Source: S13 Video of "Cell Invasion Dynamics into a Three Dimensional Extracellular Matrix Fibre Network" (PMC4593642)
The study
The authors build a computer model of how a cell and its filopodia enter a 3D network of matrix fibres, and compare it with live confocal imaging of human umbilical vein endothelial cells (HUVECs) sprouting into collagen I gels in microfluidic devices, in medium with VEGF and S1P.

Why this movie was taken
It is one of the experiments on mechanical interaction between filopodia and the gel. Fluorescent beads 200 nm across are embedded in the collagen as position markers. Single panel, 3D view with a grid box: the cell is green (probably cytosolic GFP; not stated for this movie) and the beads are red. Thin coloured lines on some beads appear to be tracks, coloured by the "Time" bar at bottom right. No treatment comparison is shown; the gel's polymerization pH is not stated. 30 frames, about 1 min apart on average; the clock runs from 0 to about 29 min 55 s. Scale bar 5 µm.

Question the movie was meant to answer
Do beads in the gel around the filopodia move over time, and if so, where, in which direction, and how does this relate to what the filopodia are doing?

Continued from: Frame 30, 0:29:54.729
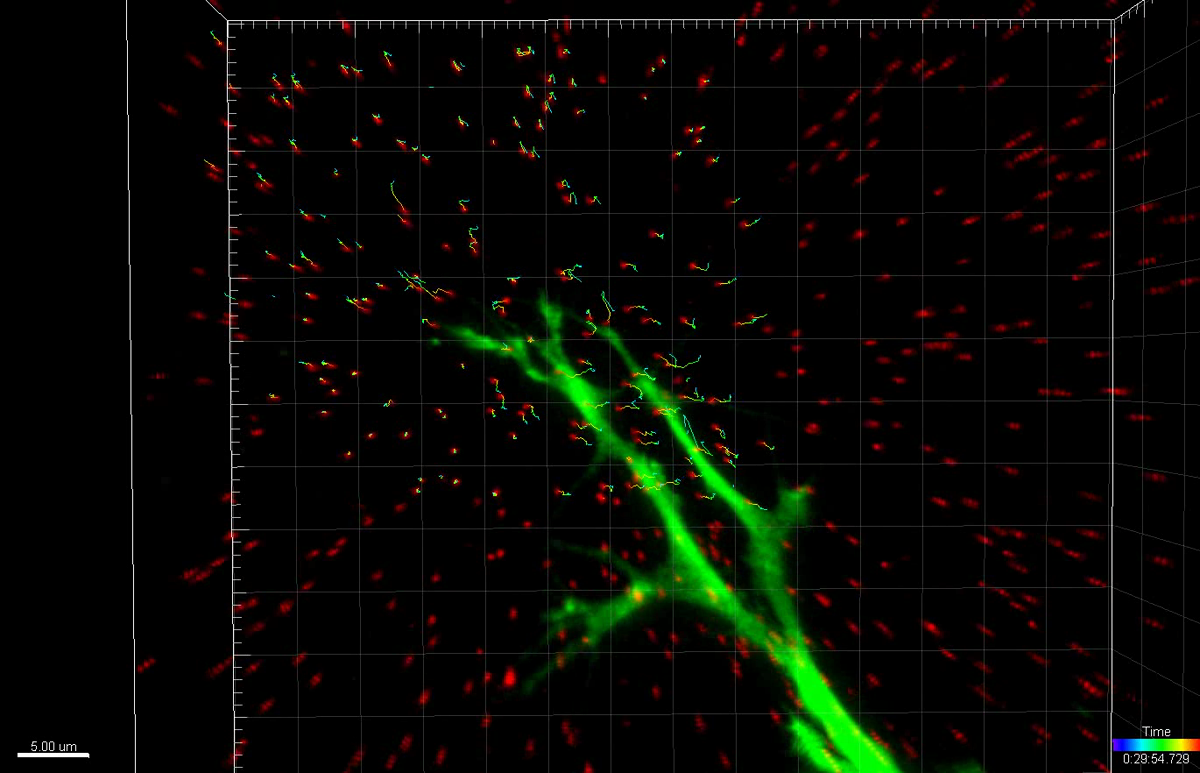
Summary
A HUVEC enters collagen by extending filopodia, gripping fibres and probably pulling on them through integrins, actin flow and myosin II, none of which is labelled here. From 0 to about 8 min, beads ahead of the arms moved roughly 0.7–1.2 µm toward the cell, some more than 10 µm beyond the leading filopodium, so linked fibres probably carried tension far into the gel. The straight arm's filopodium then shortened by about 4 µm without any recoil. Between 11:21 and 12:23 it lost another 3–4 µm and many beads sprang partway back, relaxing further until about 14.5 min. A faint thread remained, and by 16.5 min the arm was regrowing along it.

From about 17 to 25 min, beads ahead crept back inward by about 0.4 µm, regaining most of what recoil had released. A side protrusion hauled one bead about 1 µm toward the straight arm, and beads between the arms moved toward the dimmer arm until about 29 min. From about 23 to 27 min, a bead by the dimmer arm's foremost filopodium moved inward by about 1.2 µm as that filopodium thinned and withdrew. A new process then grew 4–5 µm in about a minute with little bead response. The gel ended displaced.

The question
Beads do move, mostly toward the cell. Early motion was long-range and ahead of the arms; outward recoil accompanied the straight arm's final withdrawal (12:23); later motion was slower, with a sideways gathering between the arms. Beads beyond the lower branch also crept about 1.3 µm toward it over the movie. Different regions moved in opposite directions and the quieter flanks shifted only 0.3–0.4 µm, which argues against simple whole-sample drift. Most extensions moved beads little.

The link to filopodia rests on timing and position. There is no cell-free or contractility-blocked control, the display is a projected 3D view, and adhesions are unseen. Loss of the far tip clearly preceded the recoil, but one-minute sampling cannot order the final detachment and the recoil.

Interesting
1. Recoil was incomplete, and beads stayed displaced through later retractions. Collagen may have been permanently rearranged, or other adhesions still held tension. In other work, cell forces plastically remodelled collagen and fibrin gels, leaving displacement after cell lysis (PMC6472805). The persistence here is clear; the cause is not. Lysing the cell or disrupting actin at the end would separate these: residual displacement would indicate plastic change.

2. The gel did not recoil while the straight filopodium's far end withdrew, only when its remaining length collapsed. The load may have sat on adhesions nearer the arm. I have moderate confidence, from one event. Imaging paxillin and F-actin every few seconds, with laser cuts at different points along a filopodium, would test it.

3. The straight arm regrew along a faint thread left on its former path. The thread is visible; that it guided regrowth is likely but rests on one event. Reflectance imaging of collagen with a membrane marker, over many regrowths, would show whether the thread or aligned fibres give the direction.

4. The largest net displacement was between the arms, toward the dimmer arm (about 1.4 µm, some over 2 µm). Pulling along shafts, not only at tips, could draw matrix between branches, although moving arms could also shift it. I am confident of the movement and unsure of the mechanism. Full 3D bead tracking while cutting one arm by laser would test it.

